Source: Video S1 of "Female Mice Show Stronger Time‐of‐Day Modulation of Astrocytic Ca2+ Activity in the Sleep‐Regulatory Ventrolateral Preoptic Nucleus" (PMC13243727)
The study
The authors use two-photon imaging of acute mouse brain slices to examine spontaneous calcium signals in astrocytes of the ventrolateral preoptic nucleus (VLPO), a sleep-promoting hypothalamic area. They compare males and females at two times of day, ZT-2 (light, rest phase) and ZT-14 (dark, active phase).

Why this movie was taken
It is the representative recording for the male ZT-2 condition; the file is matched to this condition by its listed caption, as no label is visible in the two frames supplied. The 300 µm coronal slice comes from an adult (P50-P60) GFAP-CreERT2::GCaMP6f mouse given tamoxifen, so astrocytes express the calcium sensor GCaMP6f (grey, brighter when calcium rises). No stimulation is applied; the slice is perfused at 32°C. Single panel, 40x objective, median filtered. The paper's recordings are at 3 Hz for 5 min; how much of that this file covers and its playback speed are not stated, and many frames are repeats (about 280 distinct of 559). No clock or scale bar is visible in the supplied frames.

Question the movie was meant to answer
What spontaneous calcium activity do VLPO astrocytes show in this condition: where, how often, how strong, how long, and is it coordinated between cells?

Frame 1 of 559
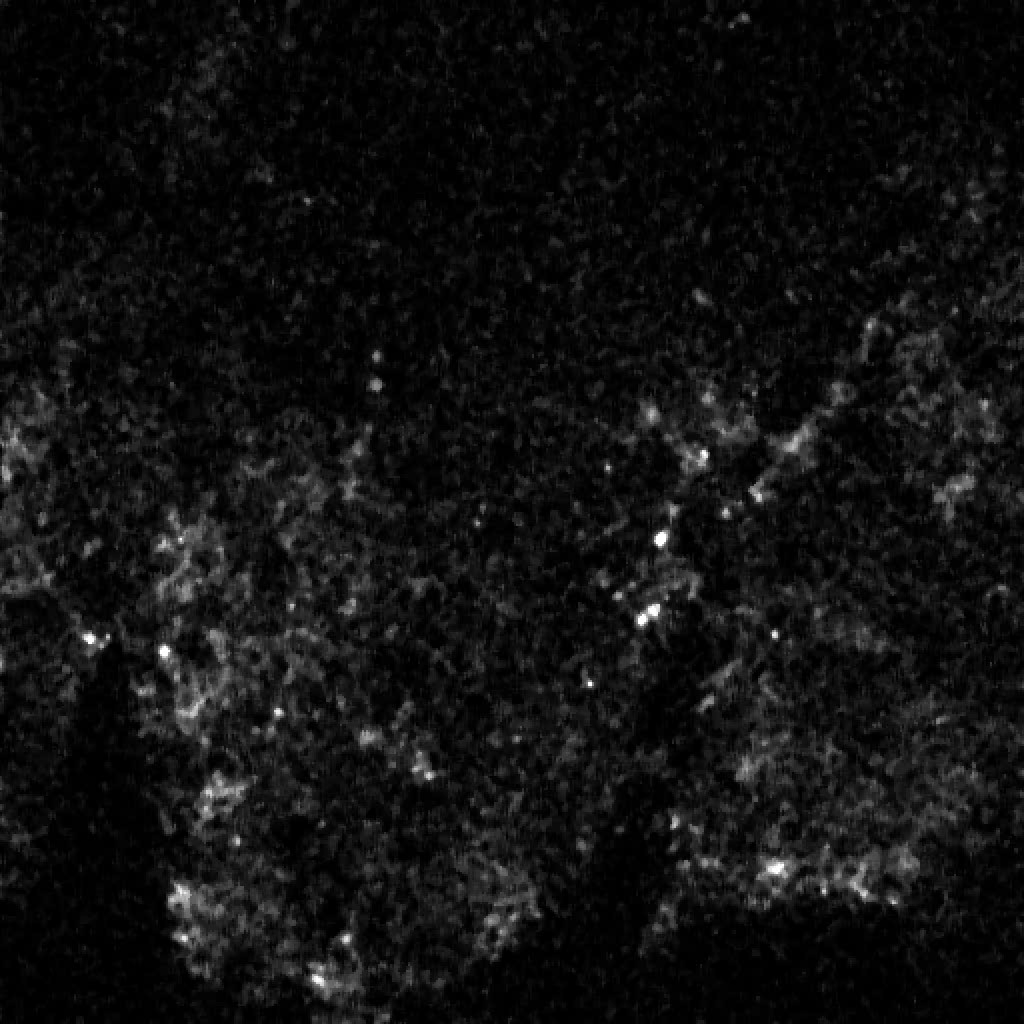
VLPO astrocytes spread fine, branching processes among sleep-promoting, largely GABAergic neurons and send endfeet onto vessels and the brain surface. In astrocytes elsewhere, calcium rises when G-protein-coupled receptors trigger IP3-dependent release from the endoplasmic reticulum, or when calcium enters across the membrane or leaves mitochondria. Many of these events stay within small process domains, while larger ones invade the soma or, through gap junctions and released ATP, neighbouring cells. With no stimulus applied, this recording asks which of these patterns arise spontaneously in a male's early rest phase.

At the start, most of the network looks quiet: GCaMP6f is dim across bushy patches of fine processes, with a few brighter branches and spots, and no cell is lit throughout its territory. The signal is uneven, probably reflecting both patchy recombination or expression and local calcium differences. Dark gaps bordered by brighter astrocyte material could be vessel lumens or the tissue edge, making the borders possible endfeet or glia limitans. One frame cannot separate active microdomains from cells with high resting calcium or more sensor, and the most compact spots could be autofluorescent; only rise and fall over time will identify events.

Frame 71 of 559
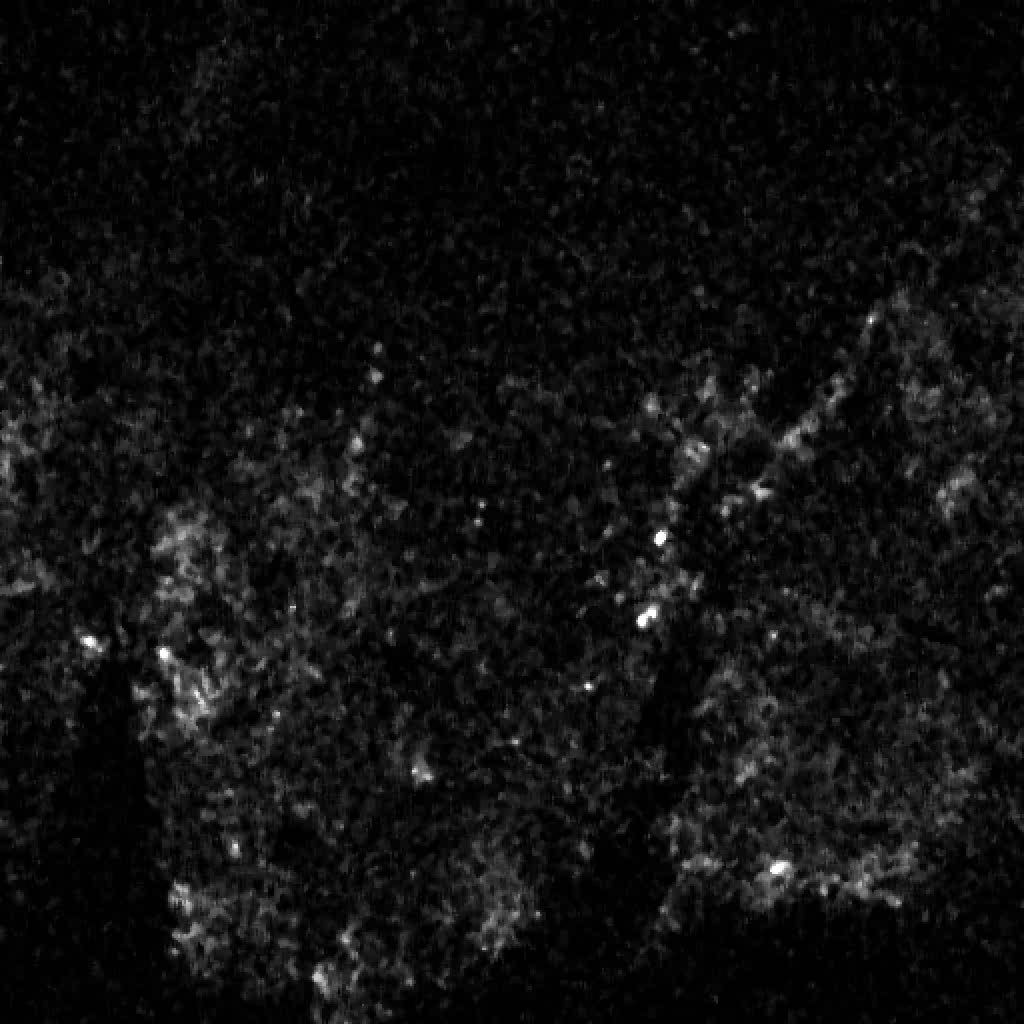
Astrocyte calcium is changing in small, separate process domains rather than across whole cells. One patch of fine processes beside the left dark gap, already raised at the start, brightens further over the first few frames, shrinks to a narrow strand and is back at background by about frame 30. Its calcium was probably being pumped back into the endoplasmic reticulum and out of the cell. Beside a small steady cluster in the tissue between the gaps, another domain flares over the same first frames and is gone by about frame 10. Later, processes curving around a dark, soma-sized gap just above the first patch brighten as that patch fades, peak near frame 55, subside and are rising again now. The gap could be an unlabelled neuron. No signal travels between these sites, so they look like independent local events, not a spreading wave.

The surrounding tissue keeps its position and brightness, which argues against drift. The most compact spots also stay nearly constant, so they are more likely autofluorescence or steady sensor signal than calcium events. None of the events reveals whether its source is store release or membrane entry.

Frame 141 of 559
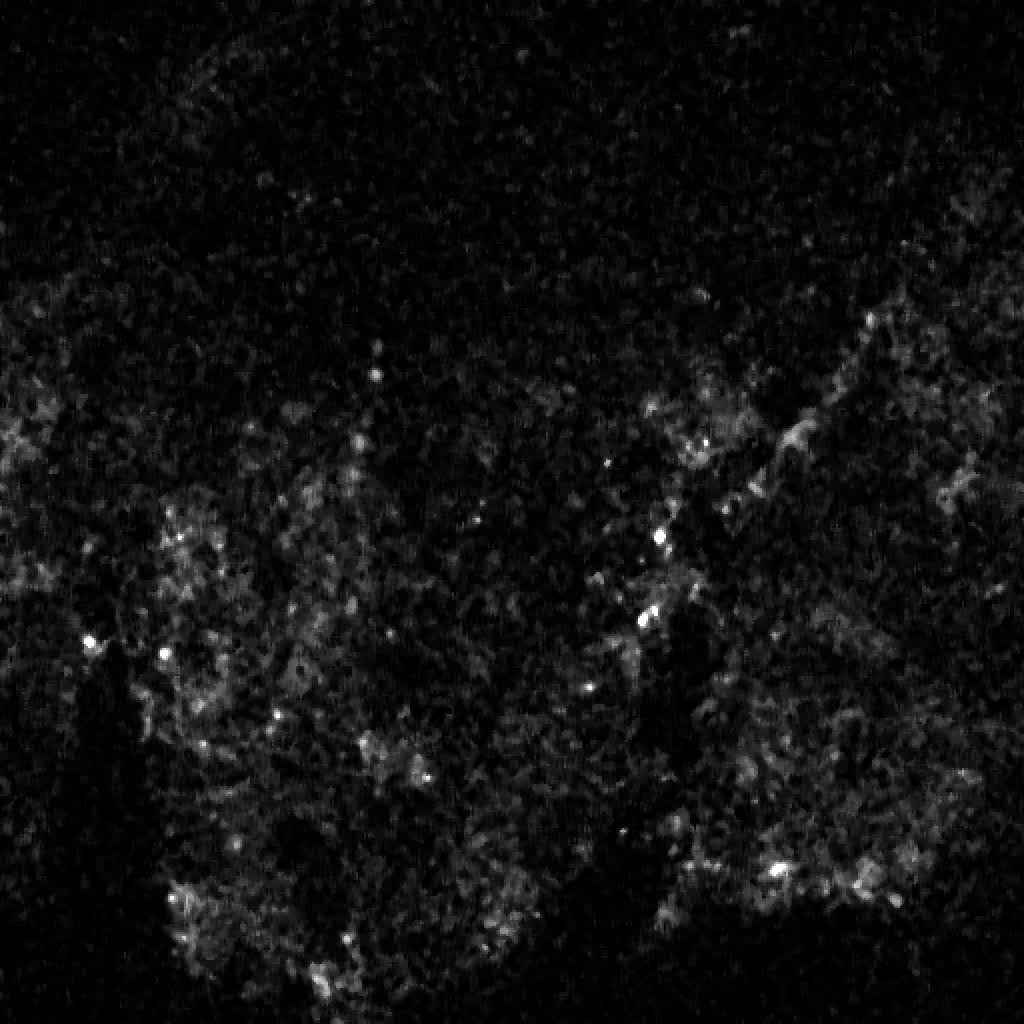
An astrocyte in the tissue beside the left gap produces the first strong calcium events, and they move between two compartments. A compact spot flares near the lower edge of the process patch at frame 117, then extends within about four frames into a thick strand curving under a dark, soma-sized gap. As the strand fades, a soma-sized, triangular compartment farther from the left gap, dark until then, flares at frames 123-126 and is gone by 129. The strand's inner end points toward that compartment through a small bead, so calcium may have passed along a process. The space between is not clearly lit, however, and two cells firing in succession remain possible.

The processes beside the left gap keep fluctuating without a sustained rise. Beside the steady cluster between the gaps, an adjoining domain lights briefly near frames 88 and 108, then from about frame 122 stays raised, while the cluster's brightest spot hardly changes. That fits repeated calcium rises in a neighbouring process domain next to a structure with steady signal. Processes at the near border of the right gap brighten modestly from about frame 135 to the end. No wave crosses to distant territories.

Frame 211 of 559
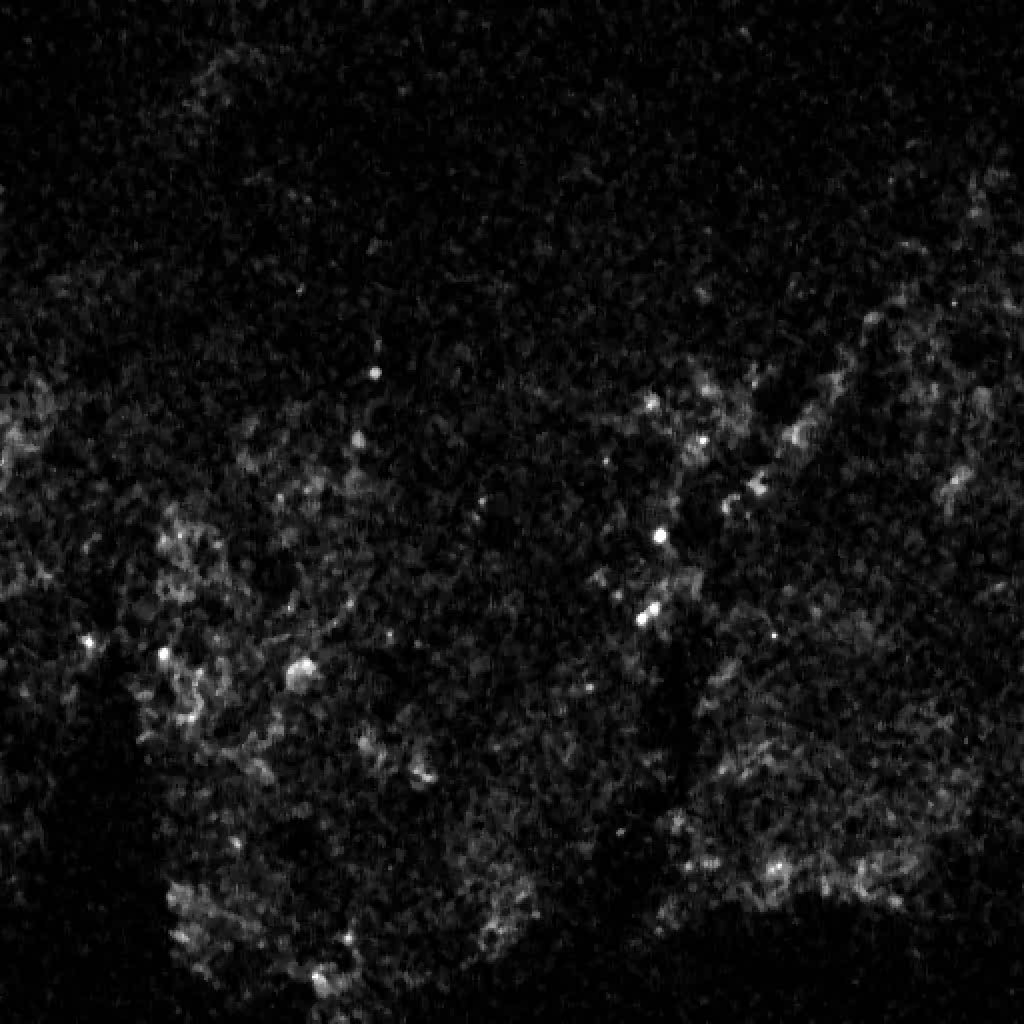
The triangular astrocyte compartment now fires repeatedly and at fairly even spacing, while the strand that flared before its first event stays quiet. It flares at about frames 146, 161, 179 and 198, each time returning to near background, and a fifth flare is beginning now, 15 to 19 frames apart. The dim arch or ring left between flares, perhaps cytoplasm around a nucleus, makes it probably a soma, although a thick branch point is possible. The evenness suggests a release-and-refill cycle of the stores, but recurrent membrane entry could do the same.

Thin processes on the side away from the gap light up during or after some flares, and a hooked process by the left gap is bright during the fourth. They do not accompany every flare, so the compartment does not reliably carry its branches with it, and the strand's silence shows that it can fire without that strand.

The domain beside the steady cluster has its own events, including a strong one at about frame 187, when the triangular compartment is dark. A small site at the tissue margin beyond the right gap flashes near frame 202. No wave crosses the field.

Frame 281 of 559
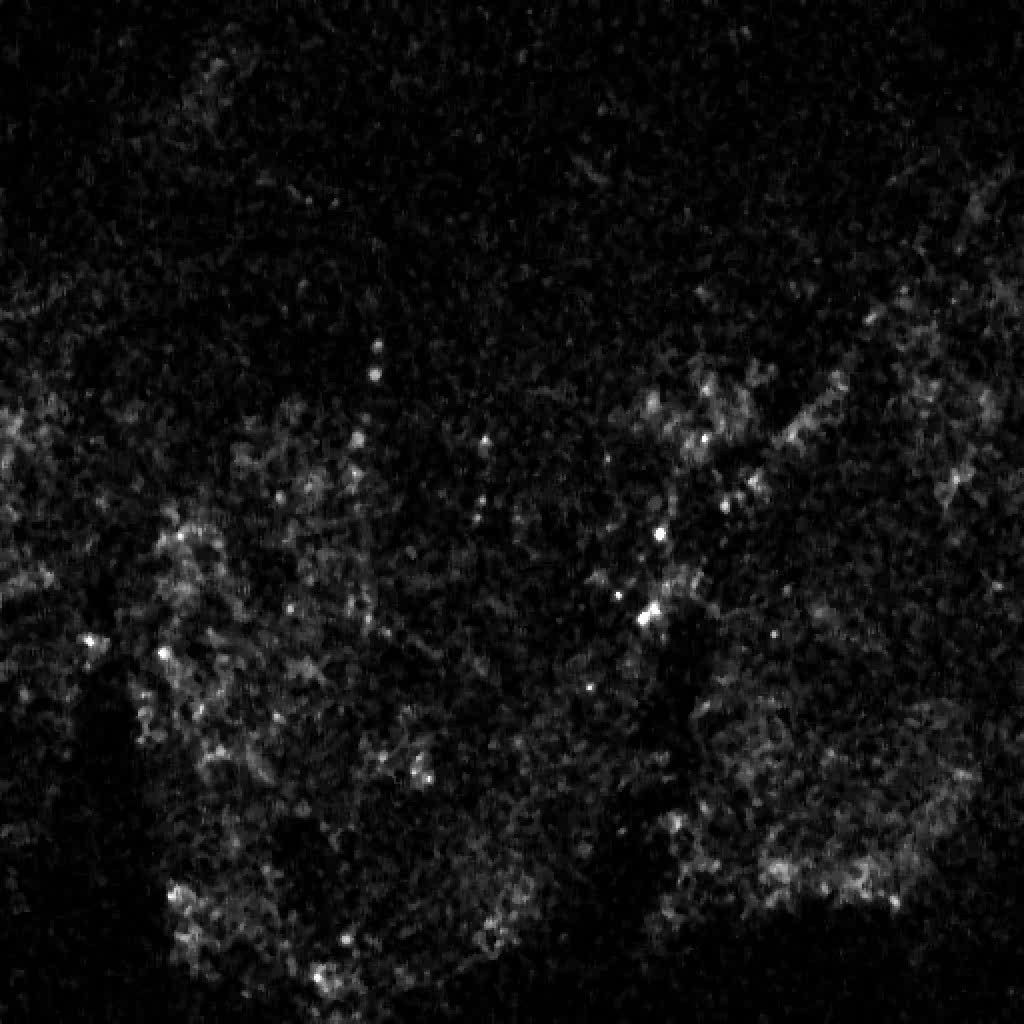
Two astrocyte compartments beside the left gap are now active: the triangular one keeps pulsing, and the one whose strand flared earlier fires on its own schedule. The triangular compartment peaks at about frames 214, 237 and 258, the middle flare being its strongest so far, and is then silent. The second, nearer the left gap, flares at about 230 and 258 and most strongly at 269, when it shows a stellate shape, a stout body with tapering arms. The shape fits a second soma with primary processes, although a large branch node of the same cell is also possible.

The order between them varies. The stellate flare at 230 comes before the triangular one at 237. At 258 the triangle rises first and the two overlap, with a faint bead and strand between them. The stellate flare at 269 follows a return to near background and has no triangular partner, so it is a separate event, not leftover release outlasting the triangle's. Loosely coupled neighbours, or semi-independent parts of one cell, would explain this.

The steady cluster does not join in, and no wave reaches distant territories.

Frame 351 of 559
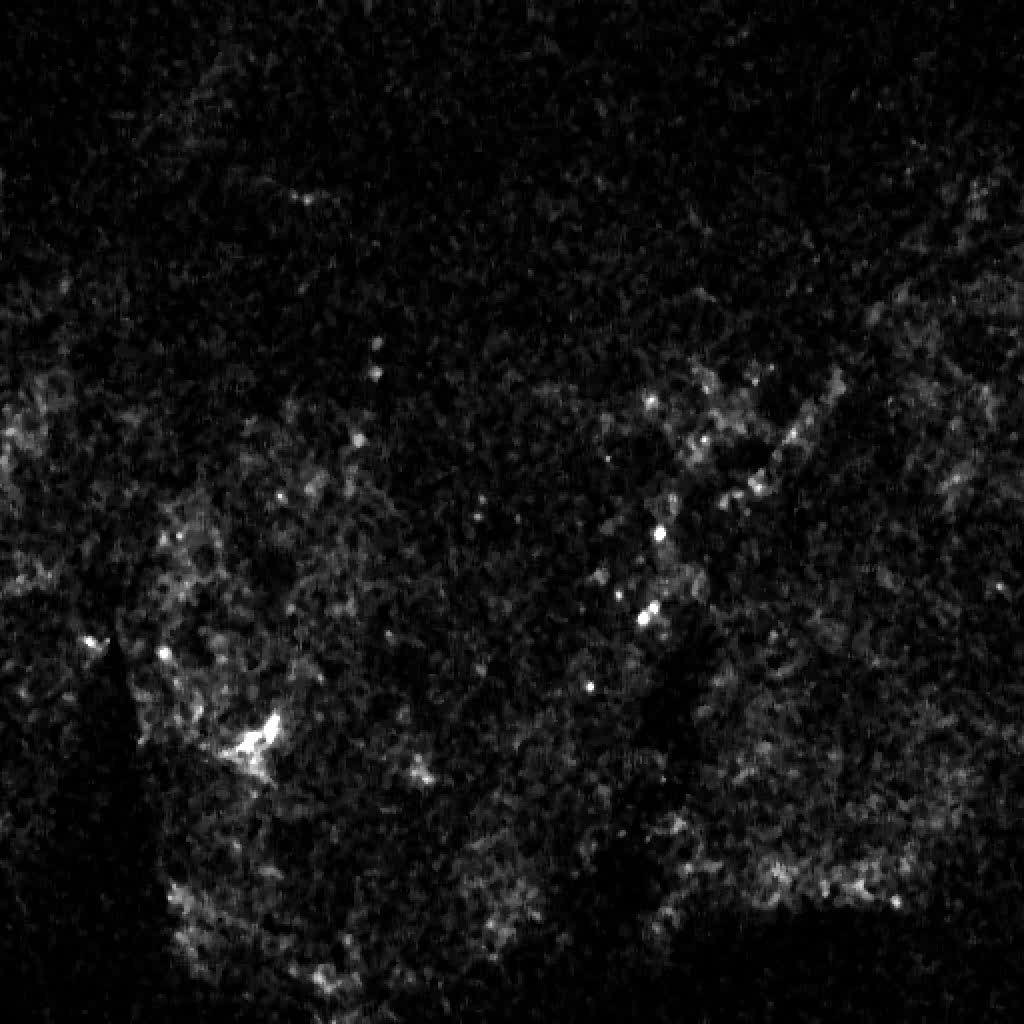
The stellate astrocyte compartment takes over and moves from brief flares to a sustained rise, while the triangular one fires only twice. The stellate arm toward the left gap lights at about frame 287, and the whole body flares strongly at 307 with the triangle dark. From about 326 the body brightens again. It dips partway near 337, then stays high to the end, with calcium filling the thick arm that points away from the left gap. Calcium is probably entering the cytoplasm faster than pumps clear it, by repeated store release or continued entry.

The triangular compartment fires modestly near 294 without the body, then strongly at 332, a few frames after the body's rise began. One can therefore fire without the other, and coupling between them is at most intermittent.

The fine-process patch that was active at the start flickers again at about 299, and a spot at the tissue margin beyond the right gap flashes near 302. A tiny site far above starts to flash at about 327. The domain beside the steady cluster brightens briefly near 332. These sites are scattered, and no signal crosses between them.

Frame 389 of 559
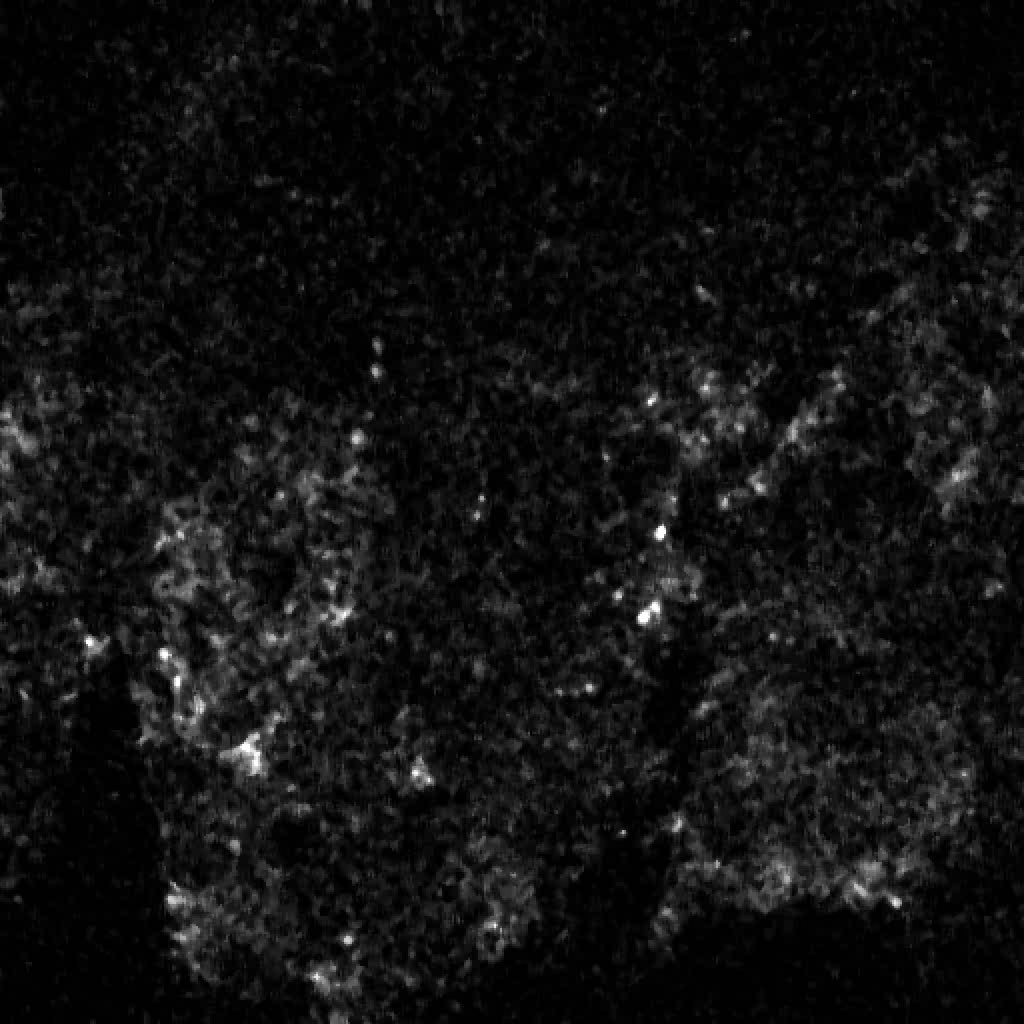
The astrocytes now show the clearest spread of calcium so far: a rise travels from the stellate body along its thick arm and into the triangular compartment. The body dims after the last note, then surges from about frame 358. The near arm is bright by 359, its outer part by 361-362 and the neck beyond by 363-364; the triangle fills at 365 and decays by 370. Regenerative release passing from one stretch of store to the next would give this order. It shows that the two compartments can be linked, either as parts of one cell or as two cells joined through gap junctions.

A thin process beyond the triangle begins to light at about 363, slightly before the triangle fills, so that part was not simply next in line. It stays raised to the end. The triangle flares once more near 375 while the body is fading, with no new surge along the arm.

The body settles at roughly twice its resting brightness instead of clearing, so release or entry continues. A tiny site far above flashes at about 352 and 376. The steady cluster is unchanged, and the spread stops within this neighbourhood.

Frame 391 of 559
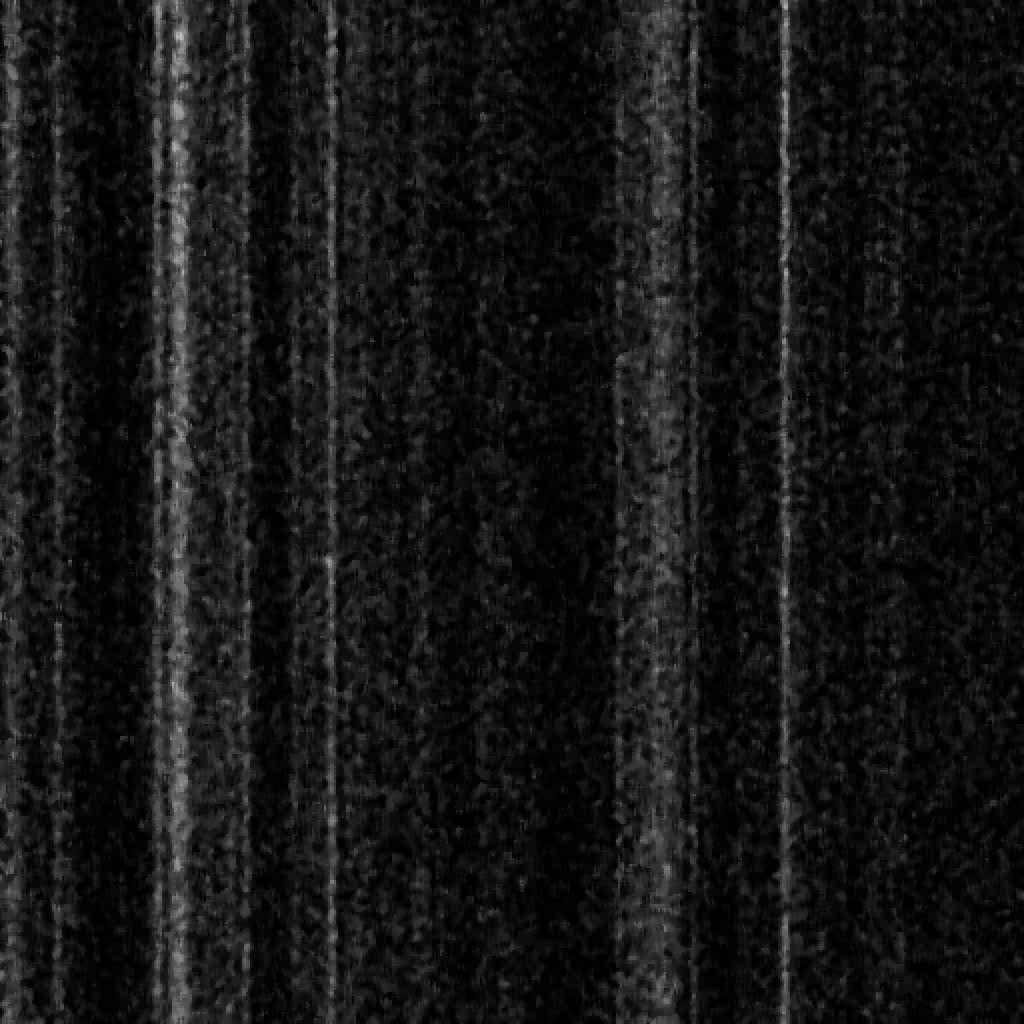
The astrocytes show no identifiable new calcium event here. Just before the image is lost, the stellate body and the process beside the left gap are both still lit, the thin process beyond the triangular compartment remains raised and the steady cluster persists, so the local activity described earlier had not yet cleared. The fine-process texture changes no more between these views than between any two neighbouring frames, as expected of weak, noisy signals, so it shows neither a focus change nor a coordinated calcium rise.

The streaked frame is most likely a scanning failure in which the beam repeated nearly one line, so it is not a wave, a synchronous event or a loss of cells. If so, the streaks follow a few astrocyte structures through time, and their nearly constant brightness would mean calcium there changed little during that brief scan. Which cells they belong to cannot be told, and any brightness difference across this break should not be read as a calcium transient.

